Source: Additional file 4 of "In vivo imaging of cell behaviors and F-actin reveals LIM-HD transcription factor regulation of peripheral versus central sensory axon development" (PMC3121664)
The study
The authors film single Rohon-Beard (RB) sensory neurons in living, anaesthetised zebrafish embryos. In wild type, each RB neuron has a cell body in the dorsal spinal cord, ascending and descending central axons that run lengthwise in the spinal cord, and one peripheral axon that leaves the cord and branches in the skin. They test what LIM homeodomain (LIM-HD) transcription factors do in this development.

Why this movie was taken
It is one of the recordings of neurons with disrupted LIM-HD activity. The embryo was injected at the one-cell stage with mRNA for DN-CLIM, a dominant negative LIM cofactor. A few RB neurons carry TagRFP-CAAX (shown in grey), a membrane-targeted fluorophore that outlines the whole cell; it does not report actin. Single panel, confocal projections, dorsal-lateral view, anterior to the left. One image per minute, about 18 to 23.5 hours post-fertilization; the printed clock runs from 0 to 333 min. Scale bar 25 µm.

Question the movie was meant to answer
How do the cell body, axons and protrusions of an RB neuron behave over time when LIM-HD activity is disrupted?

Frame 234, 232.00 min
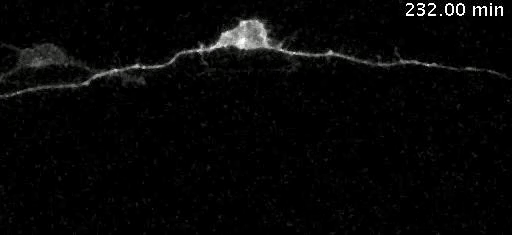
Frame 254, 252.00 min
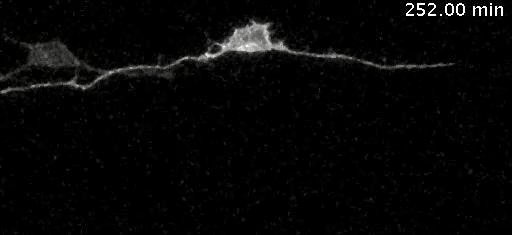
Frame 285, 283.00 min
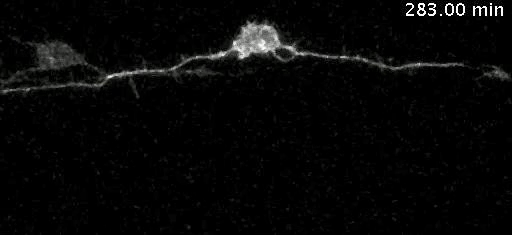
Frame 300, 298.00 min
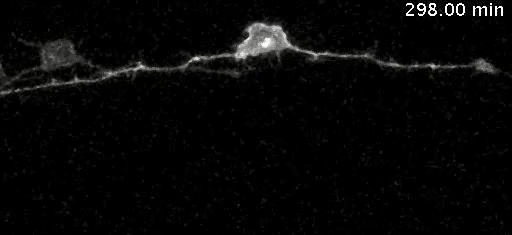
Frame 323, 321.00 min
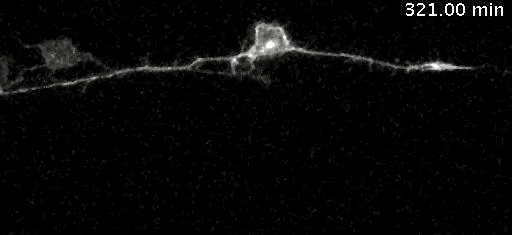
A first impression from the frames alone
Ventral filaments span to a neighbour's axon, and the two axons appear to zip together and apart. Seen: once faint axons from other cells run below this neuron, several ventral filaments end in that lane in projection (about 228-232, 304, 321-323 and 333 min). At 294-323 min the faint axon and our ascending shaft meet in a Y, and our shaft steps sharply down to the junction. By 333 min the step has smoothed and a slender filament links the two axons. By the notes, some filaments in this period also last longer (216-229, 301-309 and 305-313 min) than most earlier ones. Inference: some 'failed peripheral' processes may be axon-axon filopodia that hold a neighbour and drive zippering into the central bundle. This is a third reading beside failed peripheral initiation and aimless exploration. Contact cannot be proven in a projection.

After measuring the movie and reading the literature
Neighbouring sensory axons bundle beneath a labelled neuron
In one zebrafish embryo, a fainter neighbour's axon drew up against a labelled sensory neuron's axon as far as a bend that was already there and then ran in a lane below it, where short-lived filaments crossed it in the image; this looks like ordinary bundling, and nothing shows that the filaments cause it.

First, the limits. Whether these axons touch, and whether filaments cause anything, cannot be tested in a projection without perturbation. Full closing of the gap was seen in 1 of 4 neighbour axons measured.

Rohon-Beard central axons build the dorsal longitudinal fascicle by growing along one another. The first reader proposed that filaments from a DN-CLIM neuron hold a neighbour and drive two axons to zip together and apart.

The structures are there. A faint axon, apparently from the dim anterior cell, advances beneath the ascending shaft, lies against it anteriorly, departs in a Y about 38 µm from the soma, and mostly runs 5-8 µm below. Filaments span the gap in projection, clearest as rungs in frames 322-326 and a link in 330-335.

The zipping is half right, in one pair. The faint axon's bow closes from 15 to 4-5 px between frames 240 and 290 and stops at the bend. Against the line joining the two somata, the faint axon moved 11 px and our shaft 1 px. No lasting opening followed. The step was not made by this meeting: it measured 10.3 px at frames 171-185, before the second axon reached it, and 9.5 px at 21-35, with no labelled neighbour.

The filament cause is not supported. Closure happened where bright ventral filaments were almost absent (1 event); rungs and link came later near the soma, where the gap stayed 15-16 px. Median filament life is 1.5-3 frames in every epoch, and 2 of 4 long events precede the period named.

Measurements against my reading: ventral occupancy rose from 0.22 to 0.58 when an earlier faint axon entered the lane, so a response to neighbours is possible; that first axon stayed 9-11 px away at L -110; wild-type S2 narrowed only from 18 to 9-10 px; S5 did not close.

The layout is not special to DN-CLIM: it is in S2 and S5, 2 of 5 movies opened.

The source paper already says that central growth cones grow along neighbours and that shaft filopodia touch other central axons and could mediate recognition and fasciculation, with Figure 1F'. Figures 2, 4, 5 and 6 mark passing neighbours at most, not this episode. Shaft zippering is established in culture; zebrafish axon-axon fasciculation has been filmed.

My reading is ordinary fascicle assembly (inference, about 0.75). What is left is a single-pair hint of shaft zippering in a living embryo.

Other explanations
1. Filopodia hold and pull the neighbour, driving zippering (the first reader's idea). For: crossing filaments; higher ventral occupancy after frame 137. Against: closure was at L -120 to -80, frames 232-290, where bright ventral filaments were almost absent (1 event at L -128 to -66 in frames 216-270); the rungs and link sit at L about -45 to -20 at 322-335, where the gap stayed 15-16 px from frame 282. About 0.07.
2. Passive shaft zippering or straightening behind the growth cone. Compatible with the main explanation as its physical form; closure in 1 of 4, partial in 1 of 4. About 0.3 as a component, untested.
3. Projection overlap at different depths, or tissue rotation. For: stacks span 25-30 µm. Against: the faint axon keeps to the bent shaft for over 45 min, and it moves relative to the line between the two somata. About 0.15.
4. Ventral filaments are failed peripheral initiations or undirected exploration. For: long ones at 146 and 197, before the second axon. Not excluded; compatible with the main explanation.

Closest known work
Nearest: PMC3121664 itself (opened): same neurons, same idea of lateral filopodial contact for fasciculation, in wild type; no gap-closure measurement.
PMC5478281, Šmít et al. 2017 (passages opened): axon shafts zip and unzip behind growth cones under adhesion and tension in mouse olfactory explants; cites zippering inferred in Xenopus skin. Same form of closure; differs in being culture, with force control.
PMC2278142 (passages opened): zebrafish nucMLF growth cones fasciculate along neighbours in vivo and need TAG-1 for it; no shaft zippering in the passages read.
Left as new: one pair, in one DN-CLIM embryo, in which the gap closes behind the growth cone.

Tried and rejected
Filament detector at threshold 60 far from the soma picked up the faint axon (L -128 to -62, frames 216-335) and was discarded; threshold 80-90 left few events. Band thresholding of the faint axon gave broken segments, so peak offset and extent were used. The step as an effect of the second axon was tested and rejected; no cause is claimed for it. Sag relative to a chord could not say which axon moved; the line between somata could. The S2 trace followed the wrong process at frames 15-35 and is not used there. Closure as a general rule was tested and rejected: 1 of 4 full, 1 of 4 partial.

